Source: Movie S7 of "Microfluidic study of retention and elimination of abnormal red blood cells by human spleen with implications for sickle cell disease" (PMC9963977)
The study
The authors build an oxygen-controlled spleen-on-a-chip. One module has narrow slits; the other, the M-Chip, has human THP-1 macrophages cultured on the floor of a blood channel, under a gas channel that sets the oxygen level. They compare red blood cells from healthy donors (AA) and from homozygous sickle cell disease patients (SS), with and without oxygen.

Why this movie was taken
It is the M-Chip example for an SS red cell under normoxia (oxygenated). The red cell followed is non-sickled, with a regular biconcave disc shape. Single grey-scale panel, with no fluorescent colour; the exact optical mode is not stated. Playback is sped up 64×. No clock, scale bar, arrows or cell labels are visible in the first and last frames, and the interval between images is not given. The view is displaced between the first and last frames, so positions should be judged relative to neighbouring cells.

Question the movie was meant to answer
How do a macrophage and a non-sickled SS red cell interact over time with oxygen present, and does the shape, size or position of either cell change?

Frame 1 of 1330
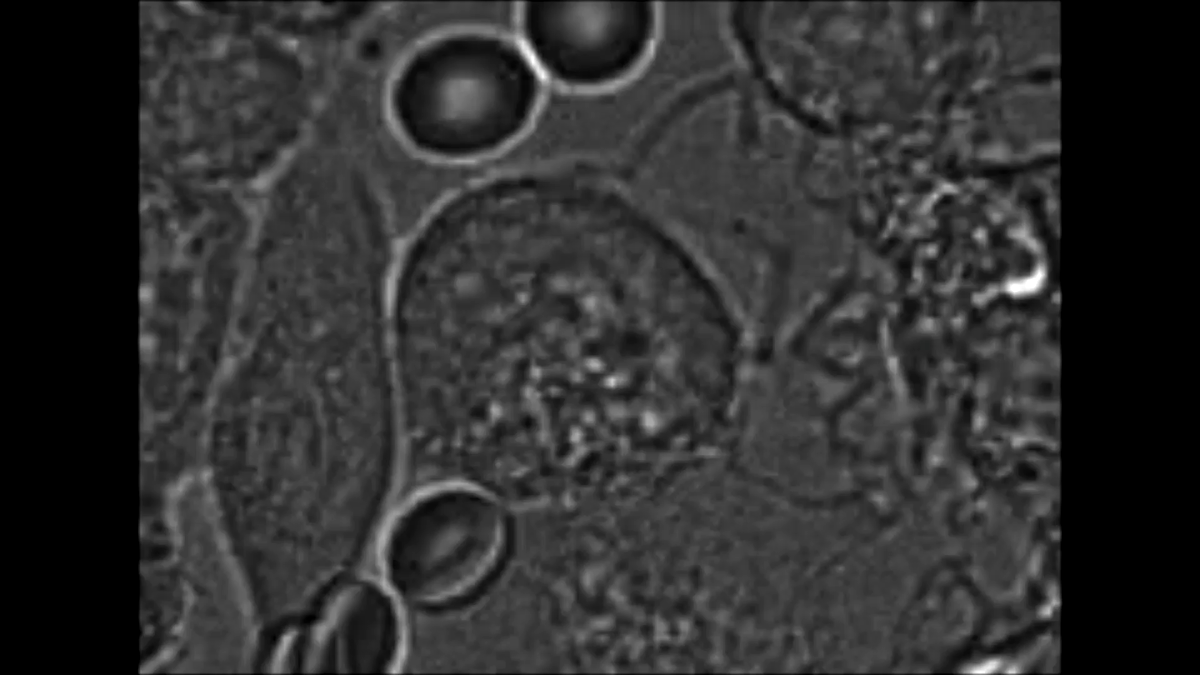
Spread macrophages are sharing a chamber with oxygenated sickle-disease red cells, and at this moment the large central macrophage shows no clear sign of engulfing one. These THP-1-derived cells stand in for the macrophages of the splenic red pulp, which in the body inspect passing red cells and eat those that look old or damaged. In other work, recognition depends on cues such as bound antibody, clustered band 3 or exposed phosphatidylserine, opposed by the "don't eat me" signal CD47. Binding must then trigger actin to push a membrane cup around the target.

With oxygen bound, HbS stays soluble, so a red cell without lasting membrane damage can keep its disc shape. Accordingly, the two red cells above the macrophage lie as smooth discs with central dimples and no spikes. The nearer one is separated from the macrophage by a narrow gap. Another red cell, tilted, sits against its lower margin, beside others seen nearly edge-on; touching does not prove adhesion.

The macrophage has a smooth, domed edge and a granular interior, probably rich in vesicles, with no recognisable red cell inside. Its neighbours extend thin, folded margins. The test is whether an SS cell that has not sickled still provokes capture, despite its normal shape.

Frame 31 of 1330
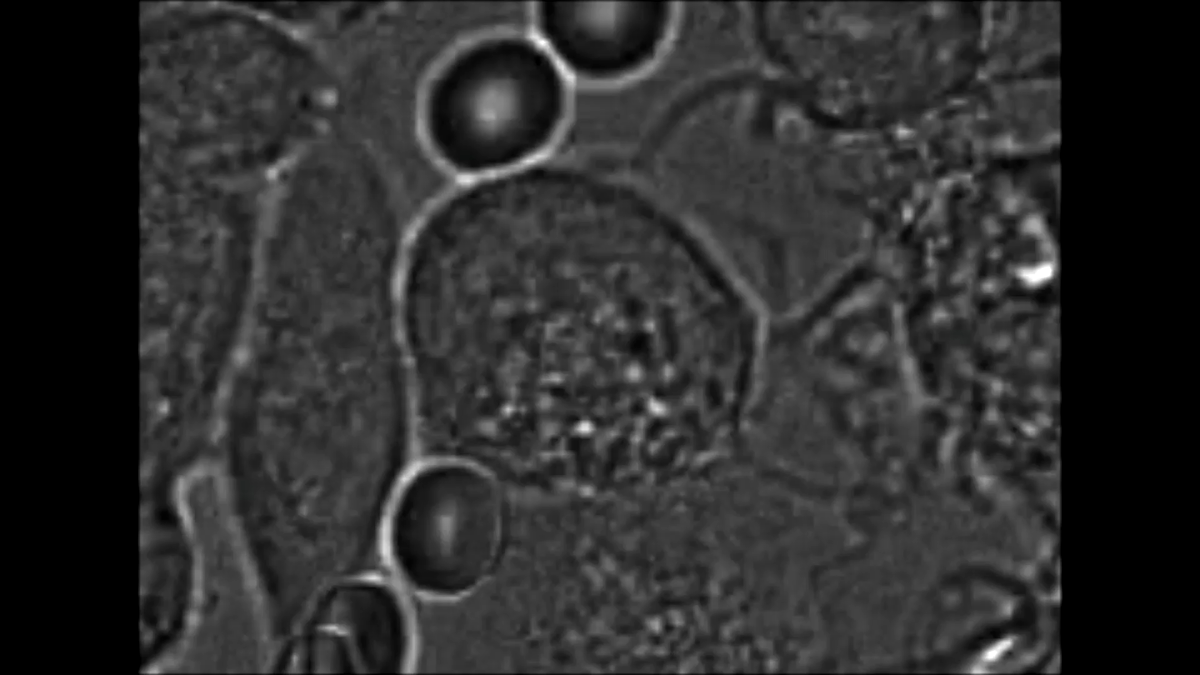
The nearer of the two upper red cells has come into contact with the macrophage, the first step that could lead to capture, though no capture is visible yet. The gap in the first frame closes in a short step about halfway through the interval, then the cells stay touching. Relative to its surroundings, the red cell moves toward the macrophage more than the macrophage's dome advances, so residual flow or settling probably delivered it, rather than a protrusion reaching out.

Around the same time, the tilted red cell at the lower margin turns more upright, which suggests that a brief flow disturbance moved both.

The touching red cell keeps its rounded outline and central dimple, as expected while HbS remains soluble. Its rim follows the macrophage's edge along a short arc, but no membrane cup rises around it. The persistent contact is compatible with adhesion, but resting against the macrophage would look the same. Granules keep rearranging inside the macrophage, probably through organelle traffic, without visibly gathering at the contact.

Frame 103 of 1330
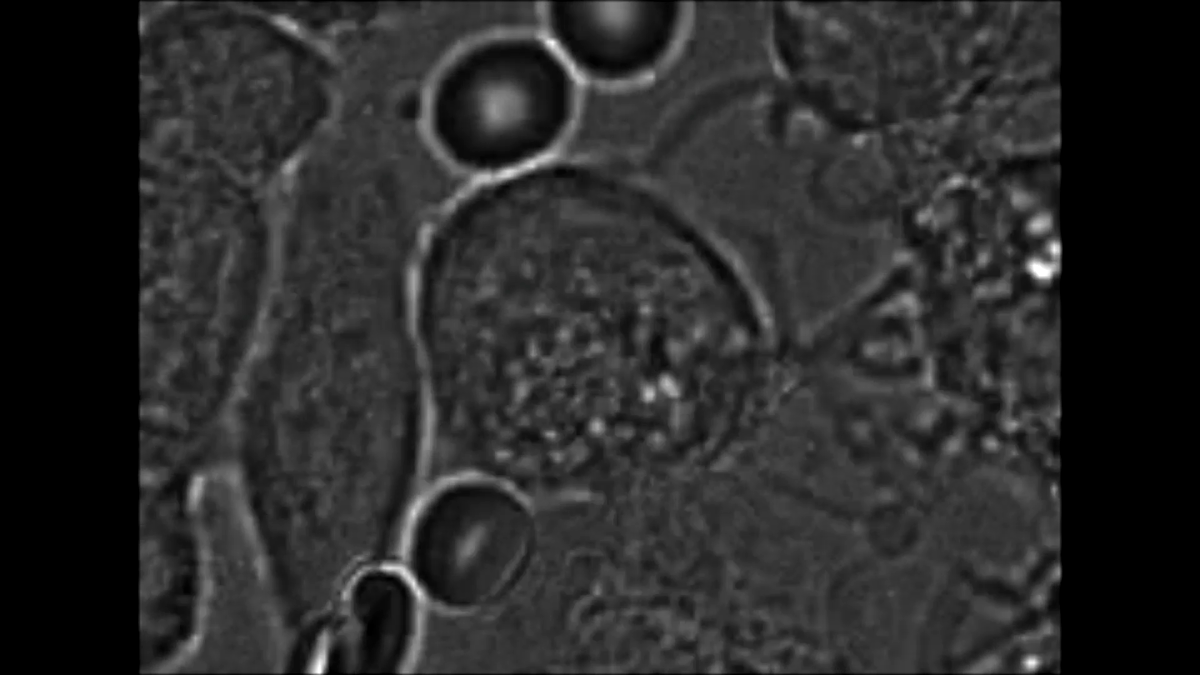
The macrophage holds the upper red cell at its surface without visibly advancing toward engulfment. Contact persists throughout, yet the red cell keeps its disc outline and dimple, the contact arc does not clearly lengthen, and no cup climbs its sides. Lasting contact makes weak adhesion somewhat more plausible, though the neighbouring red cell touching its far side could also help keep it in place.

The lower red cell rocks, leaning over, swinging upright and leaning again while staying beside the macrophage. It is probably caught at one edge and free at the other, nudged by residual flow or by macrophage movement. This repetition weakens my earlier suggestion of a single brief flow disturbance.

The macrophage itself remains active: its granules reshuffle, and its margin facing the neighbour's thin process changes from a sharp corner to a more irregular, ruffled border. That probably reflects local actin remodelling, and it lies away from the upper red-cell contact, so it is not evidence of capture.

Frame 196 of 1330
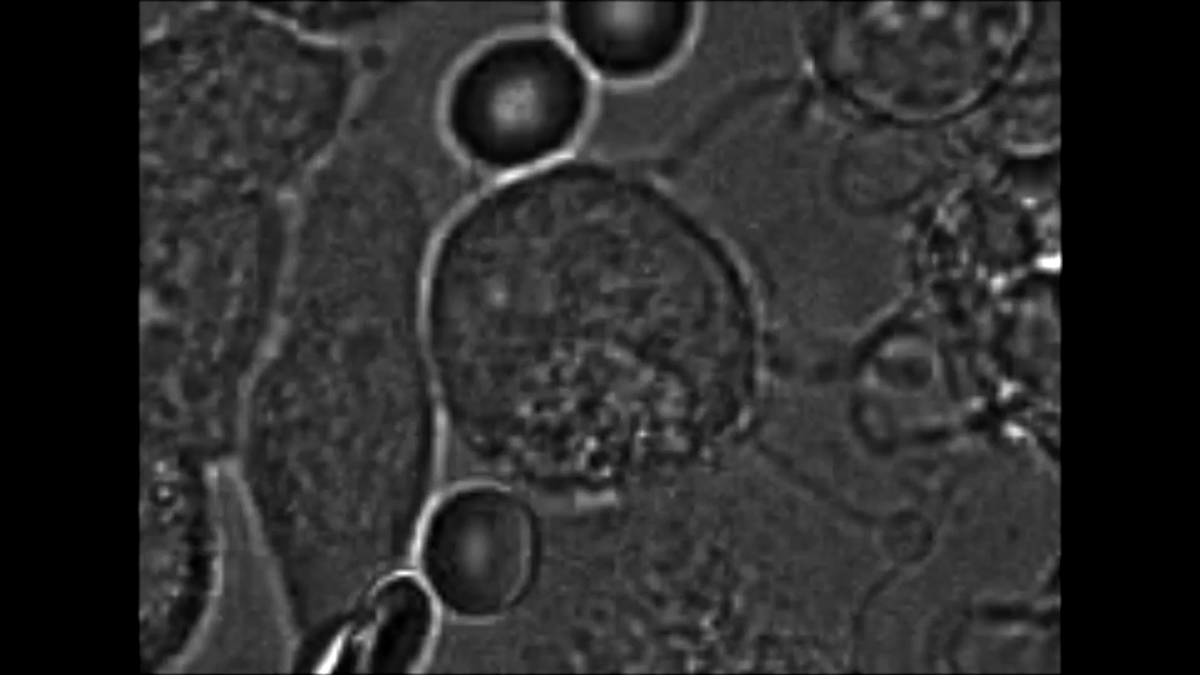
The macrophage rounds up on the flank facing its process-bearing neighbour, while both red cells stay outside it. That flank loses its corner and draws in to a smooth curve, mostly in the later part of the interval, as the neighbour's tapered process becomes blunter. Probably a local attachment has loosened and cortical actomyosin tension is pulling the edge in; a slight change of focus could add to the effect. This is retraction, not reaching.

Inside, the granules become concentrated in the lower half, leaving a smoother region beneath the upper red cell, perhaps nucleus or organelle-poor cytoplasm. A ring near the lower red cell appears briefly and is then lost, so it is not evidence of a phagosome.

The upper red cell keeps its dimpled disc and short contact, moving with the macrophage, with still no cup. The lower one turns nearly face-on and then tilts again, which supports a loose, edge-held attachment.

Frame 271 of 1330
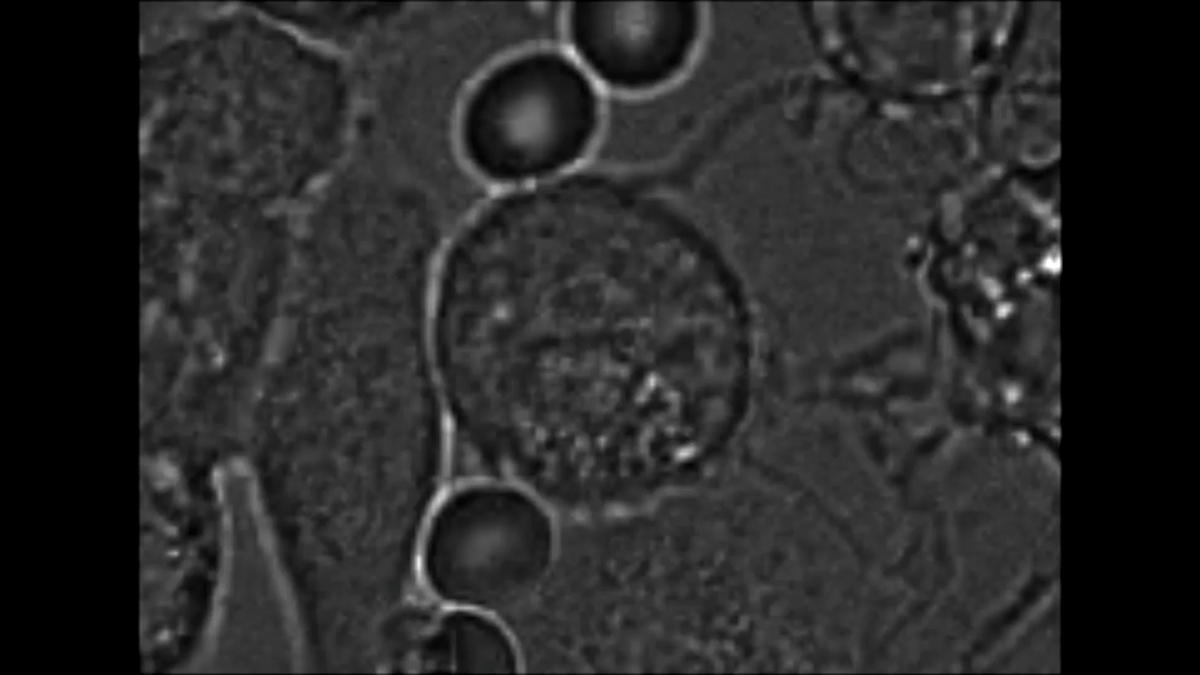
The macrophage keeps both red cells at its surface while becoming slightly more compact and circular, still without an engulfing cup. The upper red cell stays in contact, keeps its central dimple and keeps the mildly oval outline it had even before contact, about 1.2 times as long as wide, so its shape does not yet show a pull. The bright line at the contact becomes weaker and broken, possibly because the membranes have shifted in height, so it does not establish tighter adhesion.

A red cell cut by the field's edge, just below the lower red cell, changes far more. It begins as one of two discs seen nearly edge-on, then broadens: its free side becomes a smooth, dark dome, while the side over the adjoining spread cell turns pale, folded and irregular. Rolling over would explain the broadening but not the irregular side, so a phagocyte, perhaps the spread cell or one out of view, may be folding it. Overlap with its partner could look similar.

The lower red cell swings gradually toward face-on and stays there.

The process-bearing neighbour loses its looped extension, leaving thin, branched strands beside a more compact body. This probably reflects adhesion release and actomyosin retraction.

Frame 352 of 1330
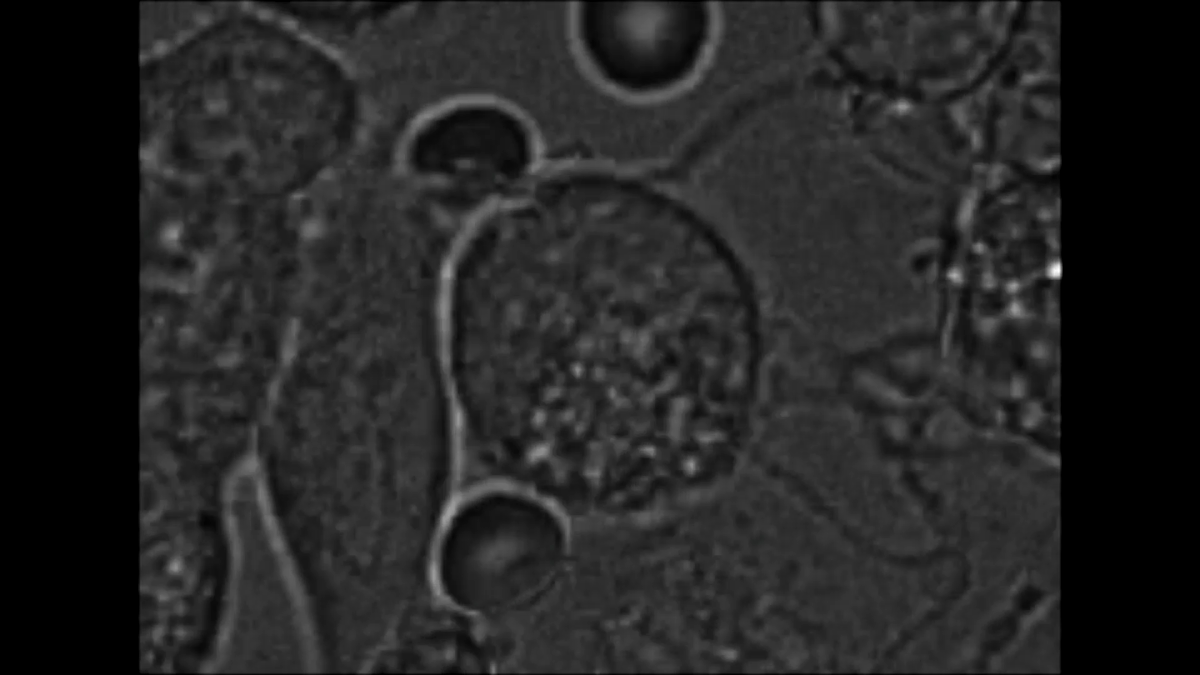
The upper red cell is now being deformed at the macrophage's border, the first strong sign of active capture there. Its dimple first draws to a point toward the contact, then narrows to a sharp slit, and the disc quickly becomes a dome with an irregular, faint lower side. It separates from the neighbouring red cell and shifts around the macrophage's shoulder, then flattens more slowly.

Because the distortion starts on the contact side, phagocyte membrane is probably gripping and folding the red cell through actin-driven pulling. The faded portion may already be under or inside a thin lamella, but a folded or tilted cell could look similar, so engulfment is not proven. The adjoining spread cell might be the one pulling. Sickling is less likely with oxygen present and the free side still smooth.

The lower red cell remains rounded at its contact, so touching a macrophage is not enough to cause this. The cell below it, at the field's edge, does crumple further: its dome shrinks to dark, folded ridges under a pale, speckled fringe. It resembles the upper cell's folding and started earlier, so a second capture may be under way, though most of it and its possible eater are out of view.

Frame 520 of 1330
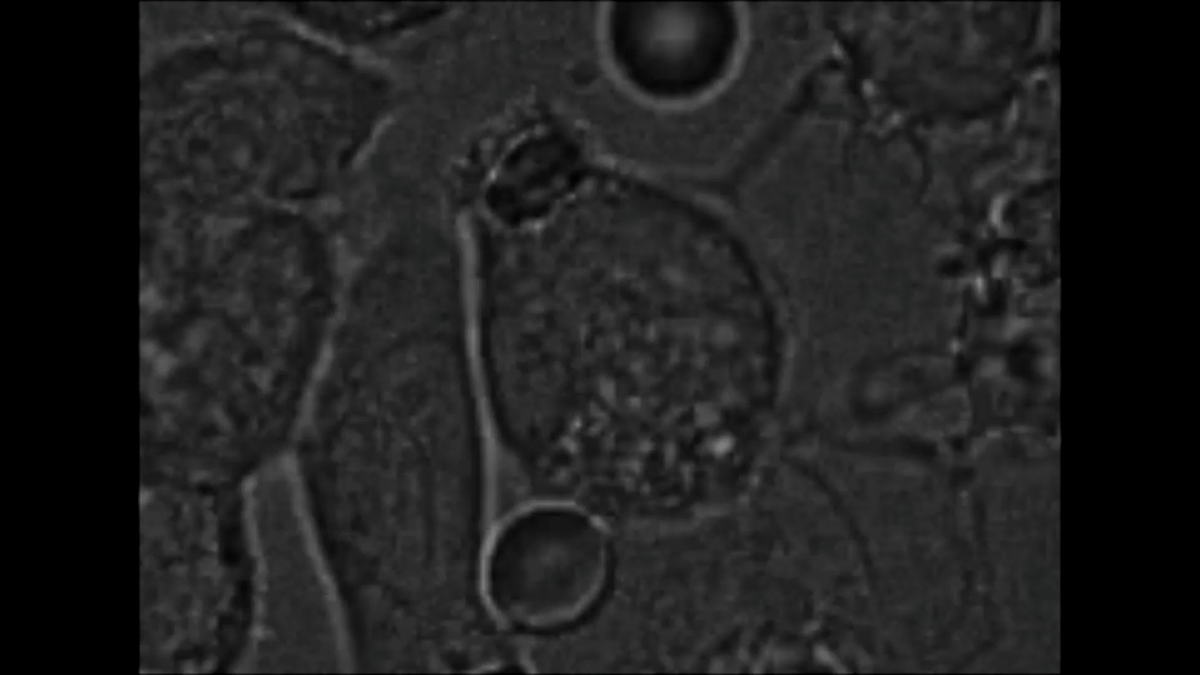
The macrophage now appears to be engulfing the upper red cell, working inward from the contact side. First the red cell's free part rounds into a dark sphere about two-thirds as wide as a face-on disc, while its attached part becomes a faint, irregular tail. Pulling membrane into the grip would use up the disc's spare surface area, leaving the remainder taut and round.

The sphere then shrinks by roughly a third in projected area while separate dark lobes appear and enlarge in the tail. Haemoglobin is probably being squeezed through a narrow neck into the part already gripped; other macrophages constrict their targets with actin protrusions and myosin-II at the cup's rim (PMC8585483). Finally both parts draw together into one compact, folded body set into the macrophage's outline. A ruffled fringe now covers its outer side, probably actin-rich phagocyte membrane closing over it. Sealing is not shown, and the adjoining spread cell, whose border meets this spot, could be contributing. The body stays dark, which argues against simple lysis, although fragmentation remains possible.

The lower red cell flips edge-on, revealing a thin, slightly bent disc, then swings back to face-on, still loose. Below it, the crumpled cell's pale, speckled part fades from view over the spread cell, leaving a dark, bright-rimmed remnant at the field's edge.

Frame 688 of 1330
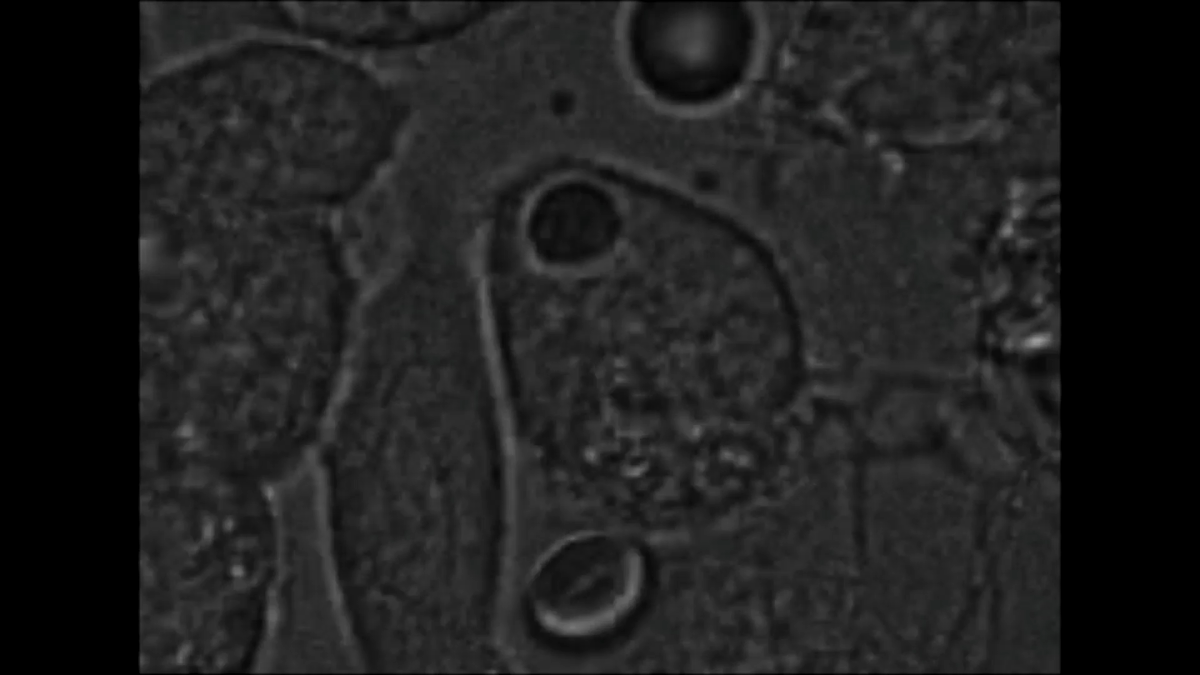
The macrophage has now apparently internalised the upper red cell, with the adjoining spread cell's border remaining outside, so the central macrophage is the likely eater. The ruffled fringe persists through the first half of the interval, then smooths into a continuous margin that runs outside the cargo. This fits phagocyte membrane closing over the target and actin disassembling afterward, though the sealing itself cannot be resolved.

The red cell changes from a folded, two-lobed body to a bean and then a smooth, dark sphere, so the earlier lobes were probably connected parts of one cell rather than fragments. The sphere is about 0.7 times as wide as a face-on disc, what a disc would give on rounding at nearly constant volume. Its persistent darkness also suggests that much haemoglobin remains. Membrane loss or a tight phagosome could explain the rounding; digestion is not evident.

Late in the interval a second, spread macrophage puts out a fine process that reaches the remaining upper red cell, a first touch without visible deformation.

The lower red cell keeps rocking, then shifts away from both adjoining cell borders late on, supporting weak attachment.

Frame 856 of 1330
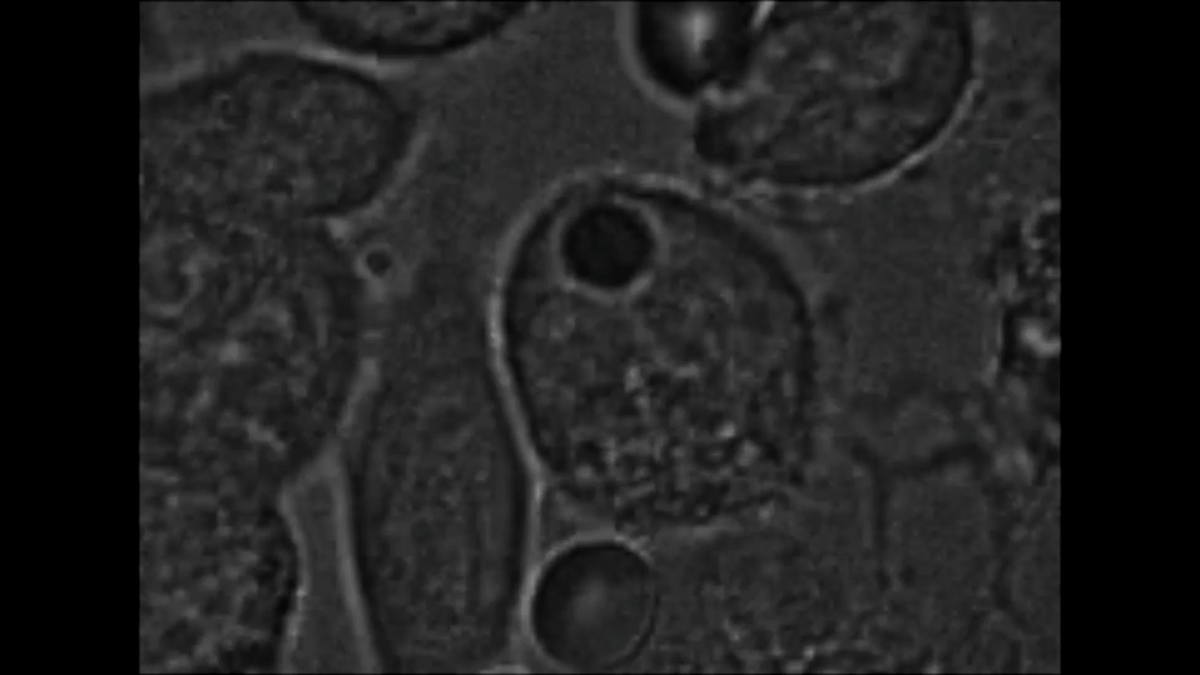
The central macrophage keeps its cargo intact while the second macrophage probes its surroundings and then begins to grip the remaining upper red cell. The swallowed cell looks briefly elongated and angular, then round again, at nearly unchanged size and darkness. It sits slightly farther from the flank bordering the adjoining spread cell, which strengthens the case that it is inside the central macrophage. Digestion is not visible; phagosome maturation could be under way unseen.

The second macrophage's margin meets the red cell almost at the start of the interval. It then extends thin processes to the central macrophage and a ruffled sheet beneath the red cell, probably actin-driven searching. Only afterward does it draw these in and gather into a rounded body against the red cell. By then the red cell's near side is pinched and notched, with a small lobe of macrophage beside it. This resembles the onset of the first capture and probably reflects local actin-driven pulling, though overlap or tilting could contribute.

The lower red cell turns face-on, edge-on and face-on again, returning to the adjoining cell's border. It remains uneaten, so uptake is still selective or dependent on firmer adhesion.

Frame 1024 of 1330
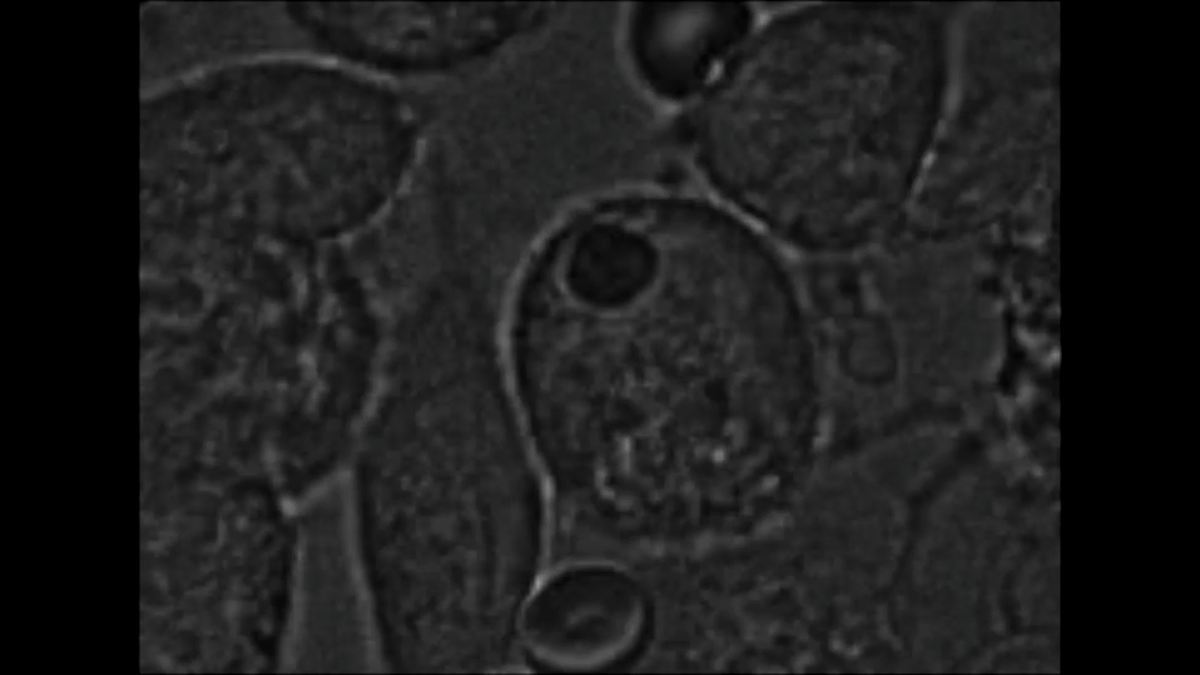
The central macrophage holds its swallowed red cell without visibly digesting it, while the second macrophage's grip on the other red cell has not become engulfment. The cargo's outline turns angular in mid-interval, then rounds again, staying dark and close to its previous size. Pale crescents that come and go along its edge could be phagosomal space or neighbouring vesicles. Probably the phagosome is being jostled or squeezed; major haemoglobin loss is not evident.

The second macrophage loses the small lobe beside its red cell, and the notch there smooths into a flatter contact. It then spreads toward the central macrophage and presses along its shoulder late on. The red cell stays outside, somewhat tapered toward the contact's lower end, so adhesion with pulling remains plausible, but my comparison with the first capture's onset is weakened.

The lower red cell keeps tilting between face-on and oblique, with its dimple visible again, still uneaten.

